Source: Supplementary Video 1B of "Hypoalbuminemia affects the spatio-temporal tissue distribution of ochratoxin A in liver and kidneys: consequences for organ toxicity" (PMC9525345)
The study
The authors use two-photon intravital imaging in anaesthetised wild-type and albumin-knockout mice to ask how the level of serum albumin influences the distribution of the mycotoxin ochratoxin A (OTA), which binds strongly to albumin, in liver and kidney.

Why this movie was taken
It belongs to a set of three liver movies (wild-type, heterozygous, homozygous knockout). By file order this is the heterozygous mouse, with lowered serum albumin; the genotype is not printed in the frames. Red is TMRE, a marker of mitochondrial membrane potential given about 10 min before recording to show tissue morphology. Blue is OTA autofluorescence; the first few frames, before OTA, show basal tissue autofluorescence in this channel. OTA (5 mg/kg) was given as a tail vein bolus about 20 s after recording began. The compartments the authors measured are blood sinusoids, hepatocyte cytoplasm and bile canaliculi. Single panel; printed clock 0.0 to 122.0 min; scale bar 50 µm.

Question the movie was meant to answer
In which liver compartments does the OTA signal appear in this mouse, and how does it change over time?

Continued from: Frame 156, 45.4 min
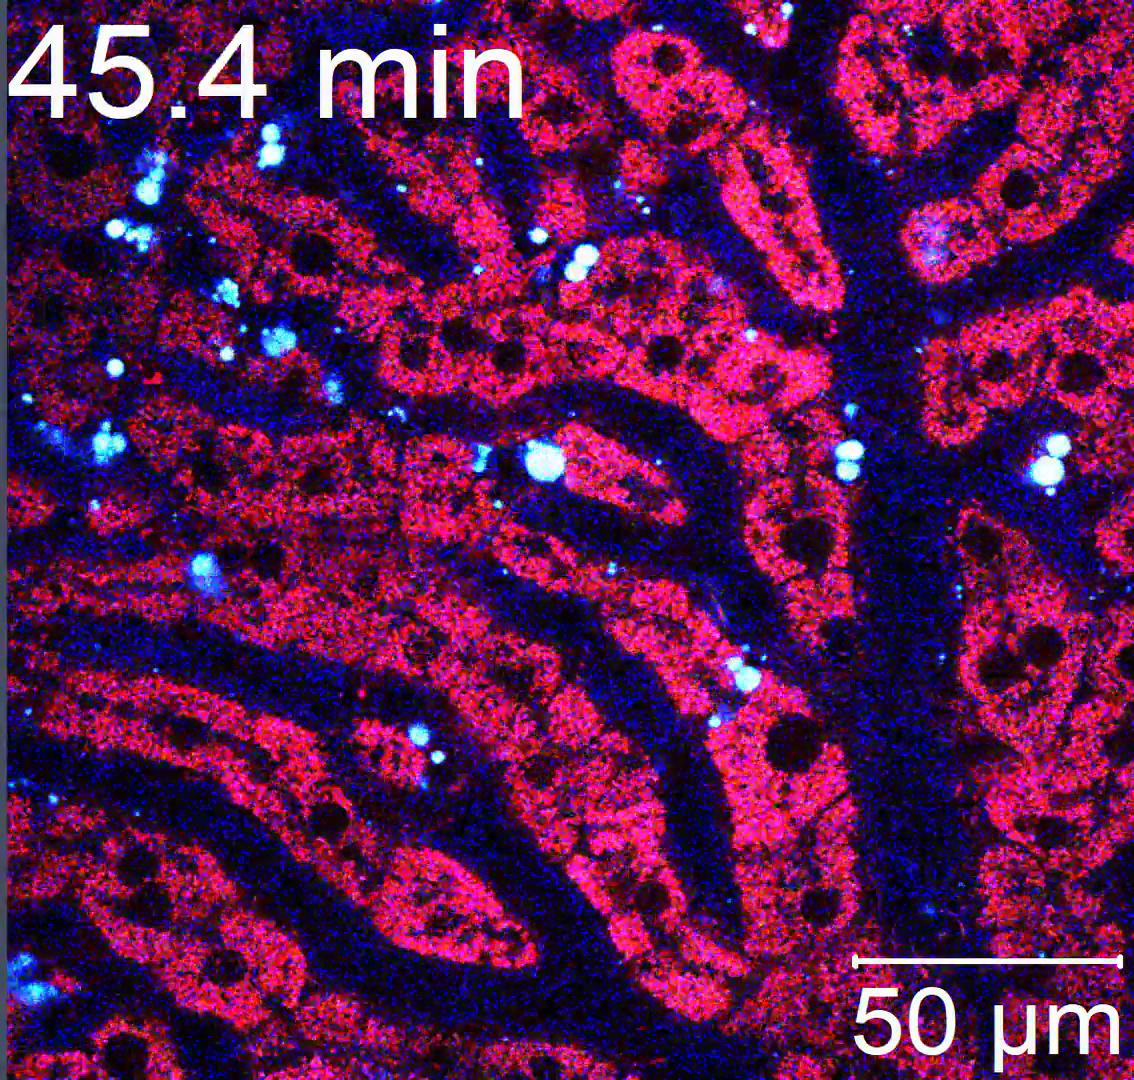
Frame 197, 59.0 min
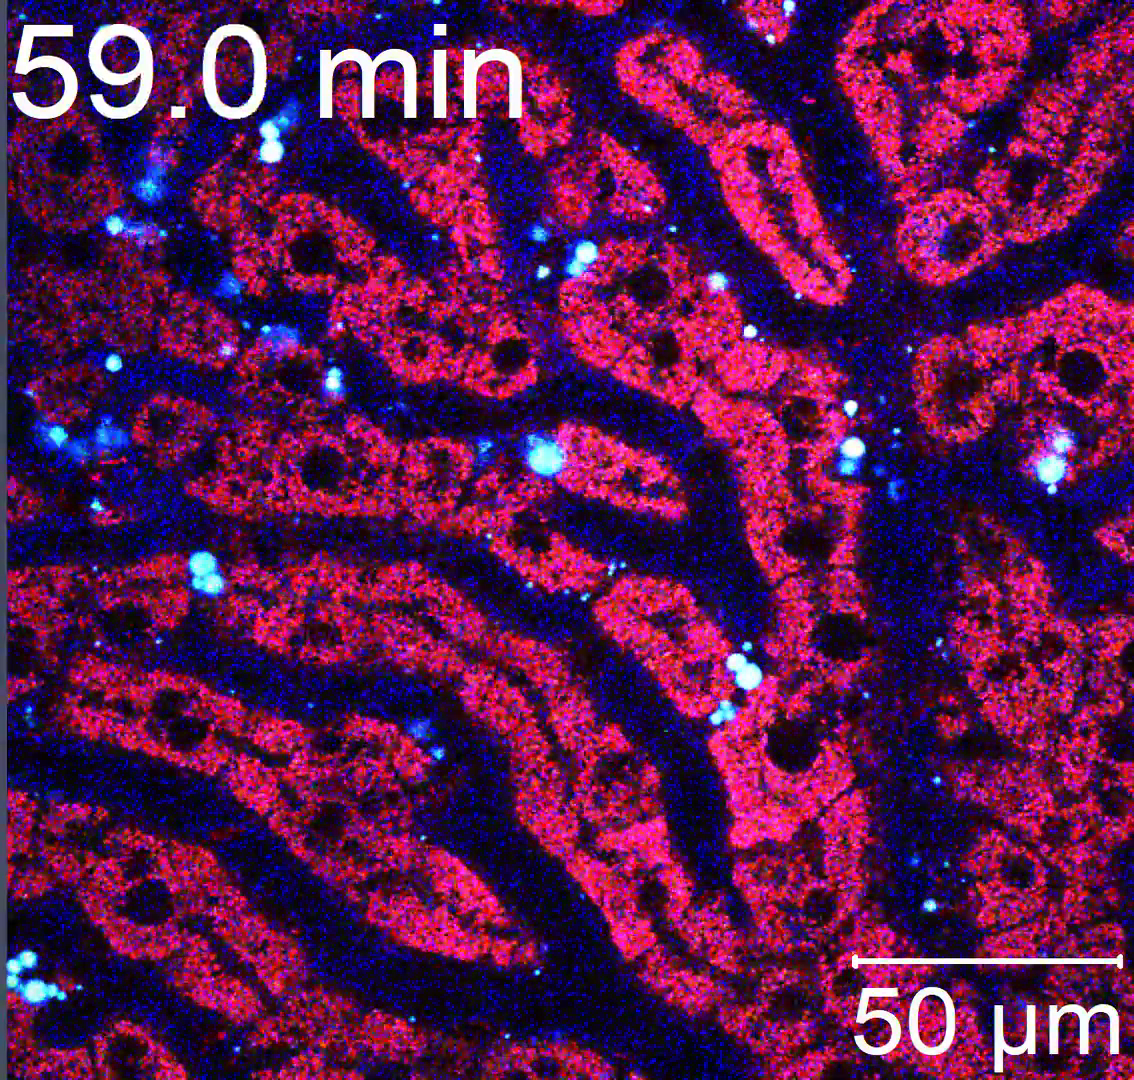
OTA remains mainly in the blood and is lost only slowly, by less than a tenth of its remaining rise between 45 and 59 min. Toxin still fills the sinusoids and wider vessel; single frames vary more than this, but the average keeps slipping down, consistent with a small free pool being removed while albumin buffers the rest.

The larger changes come from sampling depth. The tissue shifts, partly returns at about 52 min, then shifts again, and a sinusoid now separates two plates that seemed continuous. Such reversibility argues against hepatocytes retracting. The hazy patch near the vessel has weakened around a dark, round profile, favouring a depth-dependent source over progressive toxin uptake.

Long midline gaps, probably canaliculi and their mitochondria-poor borders, are clearer in several plates. Their OTA signal has almost returned to its pre-toxin level, so the early pulse of toxin in bile is nearly washed out. Hepatocyte cytoplasm shows no gain, and granular TMRE shows mitochondria remain polarised nearly an hour after dosing.

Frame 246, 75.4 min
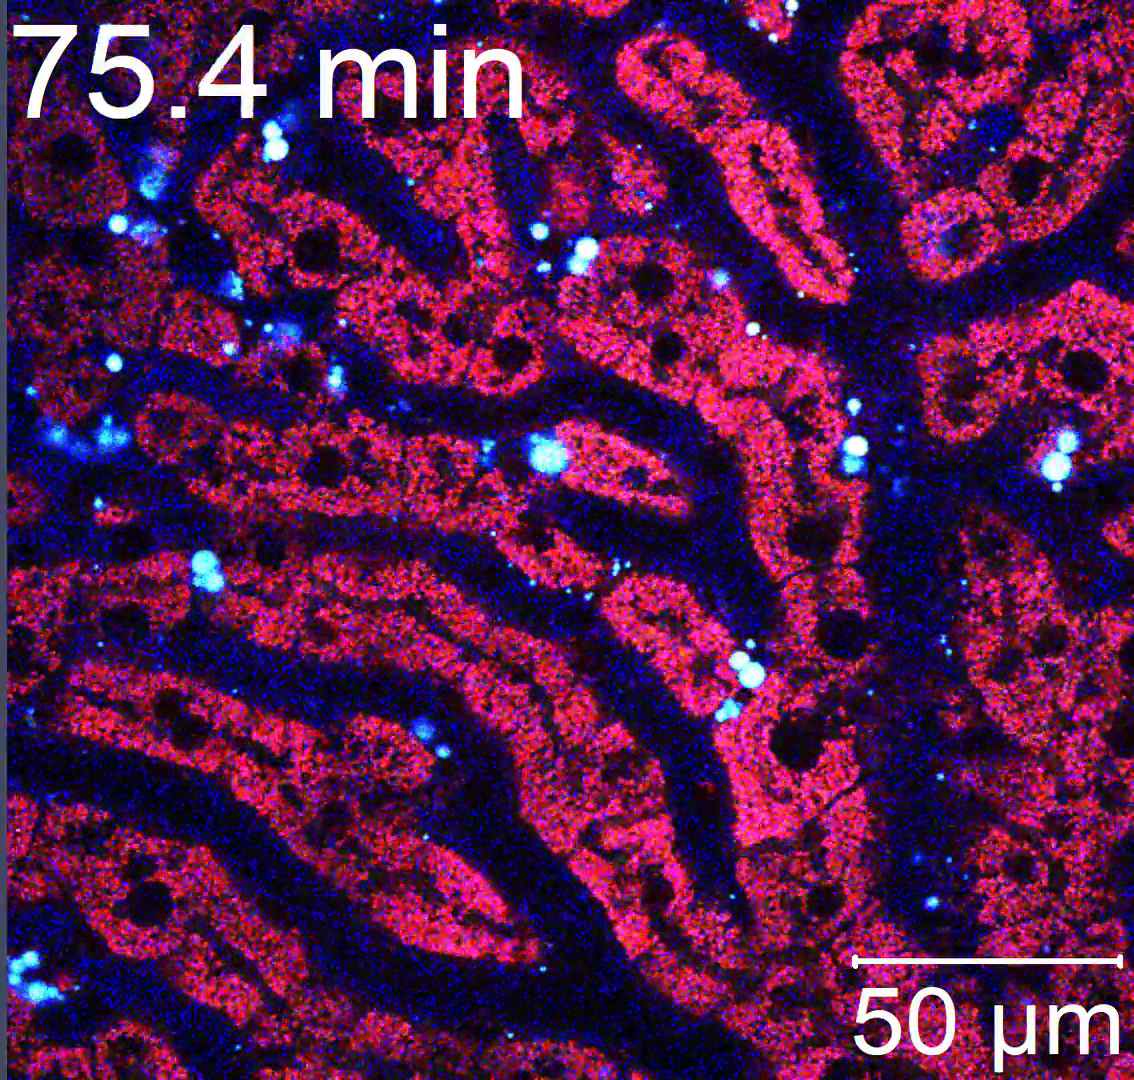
OTA is still mostly in the blood, and the liver is losing it only slowly. Sinusoids and the wider vessel are slightly dimmer at 75.4 than at 59.0 min, but the difference is small beside frame-to-frame noise and the sampled depth is still creeping. Brief TMRE-positive profiles in sinusoids at about 62 and 70 min are probably passing blood cells, which would mean that plasma carrying albumin-bound OTA is still flowing past the hepatocytes.

The hepatocytes show no toxin build-up; if anything, their cytoplasm looks a little less mixed with OTA-channel signal, and nuclei remain dark. Midline gaps and thin borders between neighbouring cells are sharper in several plates. Canalicular signal is now back at its pre-toxin level, so the bile has cleared its early pulse and any continuing excretion is too small or too dilute in flowing bile to detect. A blood space now opens within one plate, and a droplet beside a sinusoid sharpens, both fitting depth drift. Granular TMRE shows that mitochondria remain polarised.

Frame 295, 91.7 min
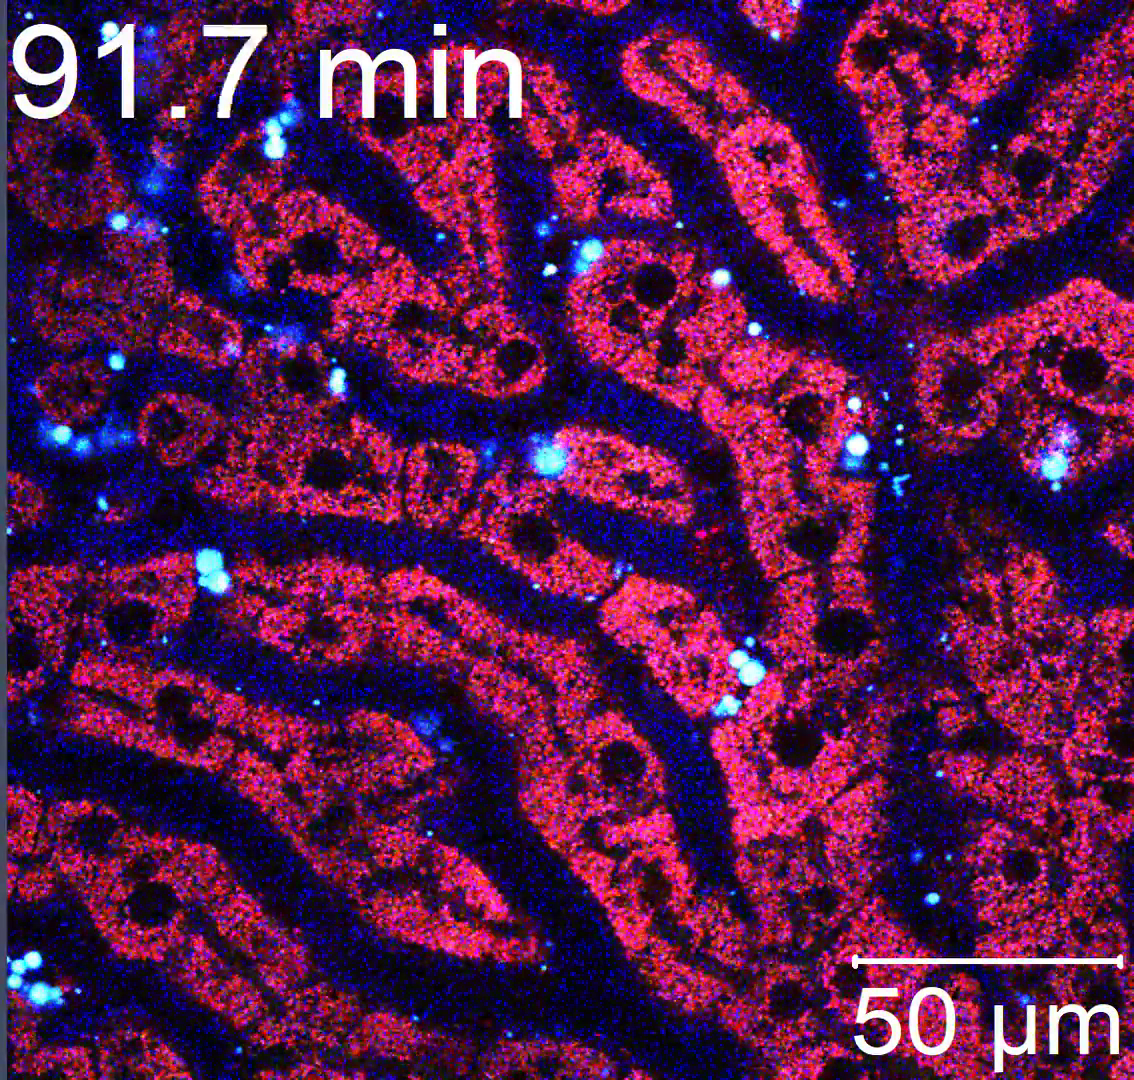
OTA is still held mainly in the blood, with no further clearance evident. Sinusoids keep their toxin signal through 91.7 min at the same average level as at 75.4 min. More than an hour after dosing, this fits slow removal from a pool that the remaining albumin still buffers.

The main change is another depth shift, fairly abrupt between 80.7 and 83.7 min: new hepatocyte nuclei appear, plate ends separate, and small droplets reappear beside the wider vessel. The hazy patch near that vessel largely gives way to a hepatocyte with a dark nucleus, further weakening any case for local OTA uptake. At one sinusoid junction a TMRE-positive speck shows at 83.7 min, and from about 89 min a TMRE-positive cell sits in the blood space and stays through 91.7 min. Staying put for minutes in a flowing sinusoid fits an arrested leukocyte or a wall cell better than a passing blood cell.

Hepatocytes show no clear cytoplasmic OTA gain. Midline gaps and cell borders, the probable canalicular sites, stay at their pre-toxin level, and granular TMRE indicates that mitochondria remain polarised.

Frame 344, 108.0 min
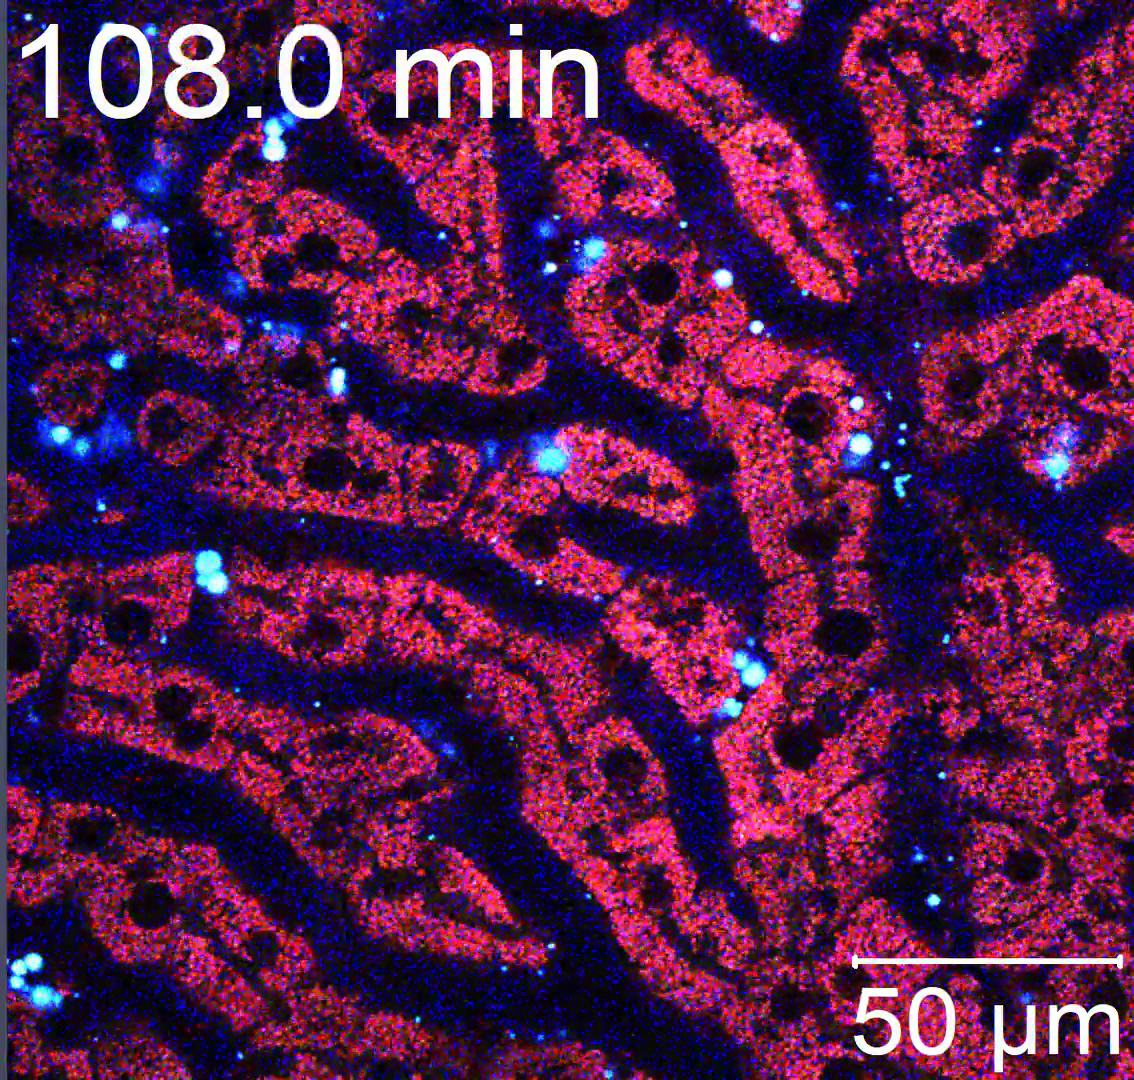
A hepatocyte at one plate end begins to lose its mitochondrial signal. Its granular TMRE is intact until about 100 min, then breaks up and roughly halves locally by 108.0 min, while the rest of that plate dims much less. Its OTA-channel signal falls in the same place to about or just below that of blood, so the blood space has not simply widened over it. Local depolarisation or mitochondrial loss is possible, but a section grazing the cell's edge could look similar.

OTA remains mainly in the blood, which dims a little further to 108.0 min, and the hepatocytes' OTA-channel signal also weakens slightly, so toxin is not visibly moving from blood into cytoplasm. Slow elimination fits, though reduced detection could contribute.

The TMRE-positive cell at the sinusoid junction lingers until about 93 min and is gone by 97.0 min, after several minutes in place, so it probably detached or left the plane. A dark, rounded profile nearby holds about half the blood's signal and stays put, except when the plane shifts, so it is probably a sinusoidal wall cell excluding plasma and its toxin. Canalicular midlines stay at their pre-toxin level. Elsewhere granular TMRE indicates polarised mitochondria.

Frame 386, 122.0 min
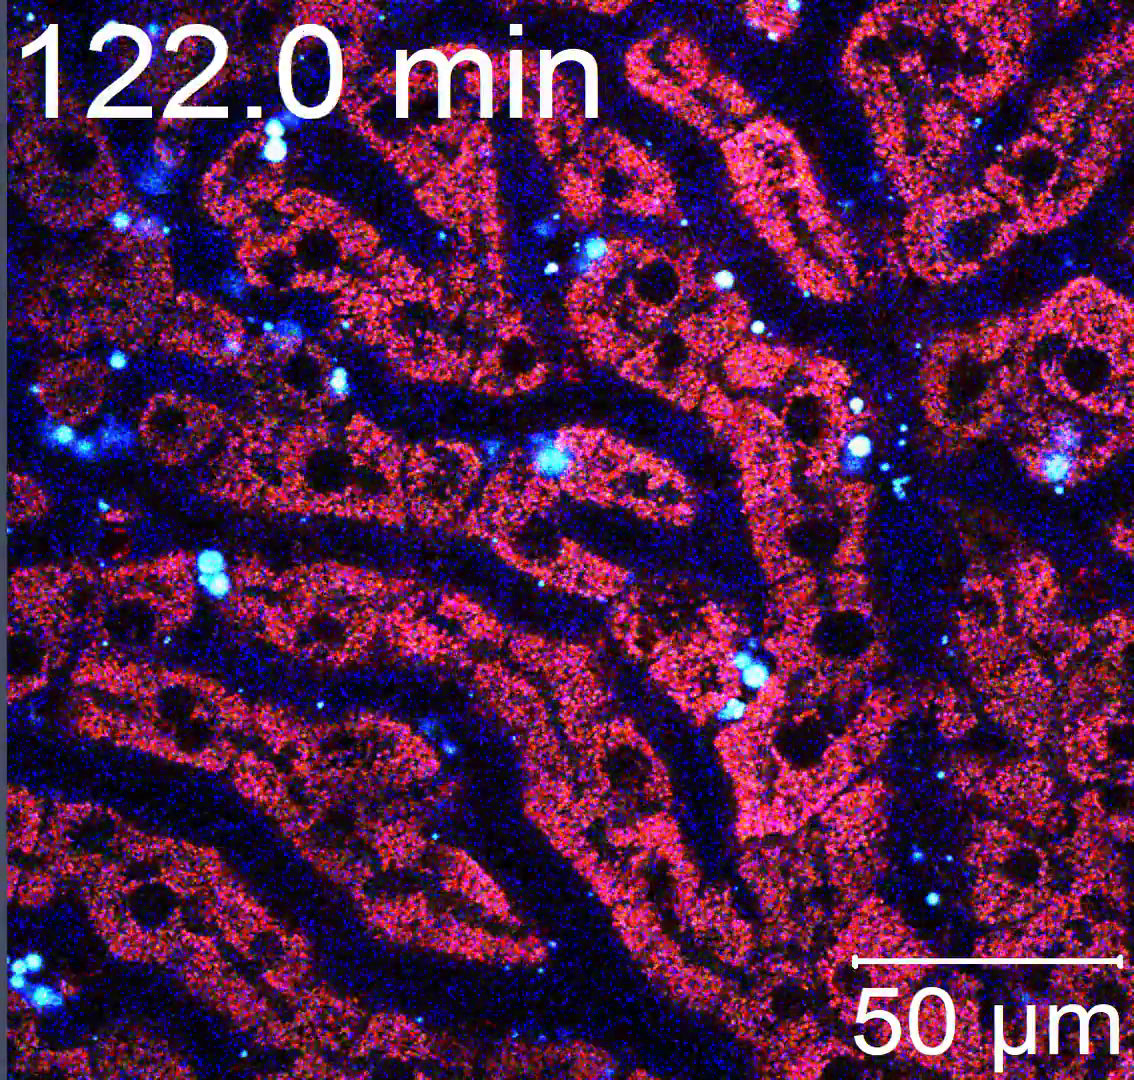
OTA is still held mainly in the blood two hours after dosing, but slow loss continues: the sinusoids and wider vessel shed roughly a tenth of their remaining rise between 108.0 and 122.0 min. This fits continued buffering by the remaining albumin, with some contribution from weaker detection, since droplets and cytoplasm also dim slightly. A rounded, TMRE-positive profile in a sinusoid at 110.4 min is gone by 112.7 min, probably a blood cell and so a sign that flow continues. The dark profile I took for a sinusoidal wall cell stays in place and keeps excluding toxin.

Hepatocyte TMRE is slightly weaker and more mottled overall, and the plate end that had begun to lose granular signal has lost most of it, while its neighbours hold theirs. The lost area stays darker in the OTA channel than blood, so it is not simply replaced by sinusoid. General dye washout explains the overall fall; a local loss of mitochondrial potential is the more likely reading at the plate end, though depth drift cannot be excluded.

Hepatocyte cytoplasm gains no visible OTA, and the canaliculi stay at their pre-toxin level, so no renewed excretion into bile is detectable.

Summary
In liver, fenestrated sinusoids let albumin-bound OTA reach hepatocytes, which can take it up and export it into canaliculi. Before OTA (0.0 min), sinusoids were dark and hepatocytes held granular TMRE, showing polarised mitochondria. Toxin reached some sinusoids at 0.3 min and all visible perfused channels within seconds. Blood signal peaked at once, lost about a fifth of its rise by 10 min, and then fell slowly to somewhat under half of it by 122.0 min. Cytoplasm rose by only about 7% in the first minutes. Canaliculi rose after a delay, from about 1 min, peaked near 6 to 9 min some 40% above their starting level, had lost half of that rise by about 30 min and were back at baseline by about 65 to 75 min. The system thus passed an early pulse of OTA into bile and then held the rest in blood. Buffering by the remaining albumin would explain this, but the movie does not measure binding. Nuclei stayed nearly dark. Most hepatocytes kept TMRE, though it was weaker by the end, and one plate end lost most of its signal after about 100 min. The imaged plane drifted steadily, with jumps, so the late frames do not sample the same cells' depths as the early ones.

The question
OTA appears in sinusoidal blood at once and stays there as the main compartment, declining slowly. It appears weakly and briefly in hepatocyte cytoplasm, and transiently in bile canaliculi, with a half-time of about 20 min after the maximum. This resembles wild-type mice given 10 mg/kg, where canalicular signal was also transient and blood reached a plateau (PMC8166722); that study attributes early excretion to toxin not yet protein-bound. In the companion movies, identified by file order, the wild-type liver shows only a small immediate canalicular step and the homozygous knockout keeps little OTA in blood while its canaliculi rise for longer, so this mouse lies between them. One mouse each cannot prove that albumin level is the cause. Small uptake is hard to measure because basal signal fills the cytoplasm, and late fading of blood includes some loss of detection: cytoplasm falls about 13% below its starting level, far less than the blood's loss.

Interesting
First, while cytoplasmic OTA-channel signal falls below its 0.0 min level, hepatocytes more than double their signal in a third, unlabelled channel, in an increasingly mitochondria-like pattern. Falling NAD(P)H with rising oxidised flavin would give this; so would bleaching plus a TMRE photoproduct. The third-channel rise occurs in all three livers, so it does not depend on albumin. Confidence is high for the change, low for its cause. Vehicle-injected mice without TMRE and NAD(P)H lifetime imaging would test it.

Second, at one plate end TMRE falls by about two-thirds after 100 min, and the area stays darker in the OTA channel than blood, so it is not simply a sinusoid moving in. Local mitochondrial depolarisation is plausible; depth drift is possible. Confidence in toxicity is low. Depth stacks, vehicle controls and a potential-independent mitochondrial marker would separate these.

Third, before OTA, hepatocytes in the region farthest from the wider vessel hold less TMRE, and bright droplets cluster there. This might reflect lobular zonation of mitochondria and stellate-cell stores, or simply a tilted plane. Confidence is moderate for the pattern, low for zonation. Depth stacks, flow direction and later staining for glutamine synthetase and stellate markers would test it.

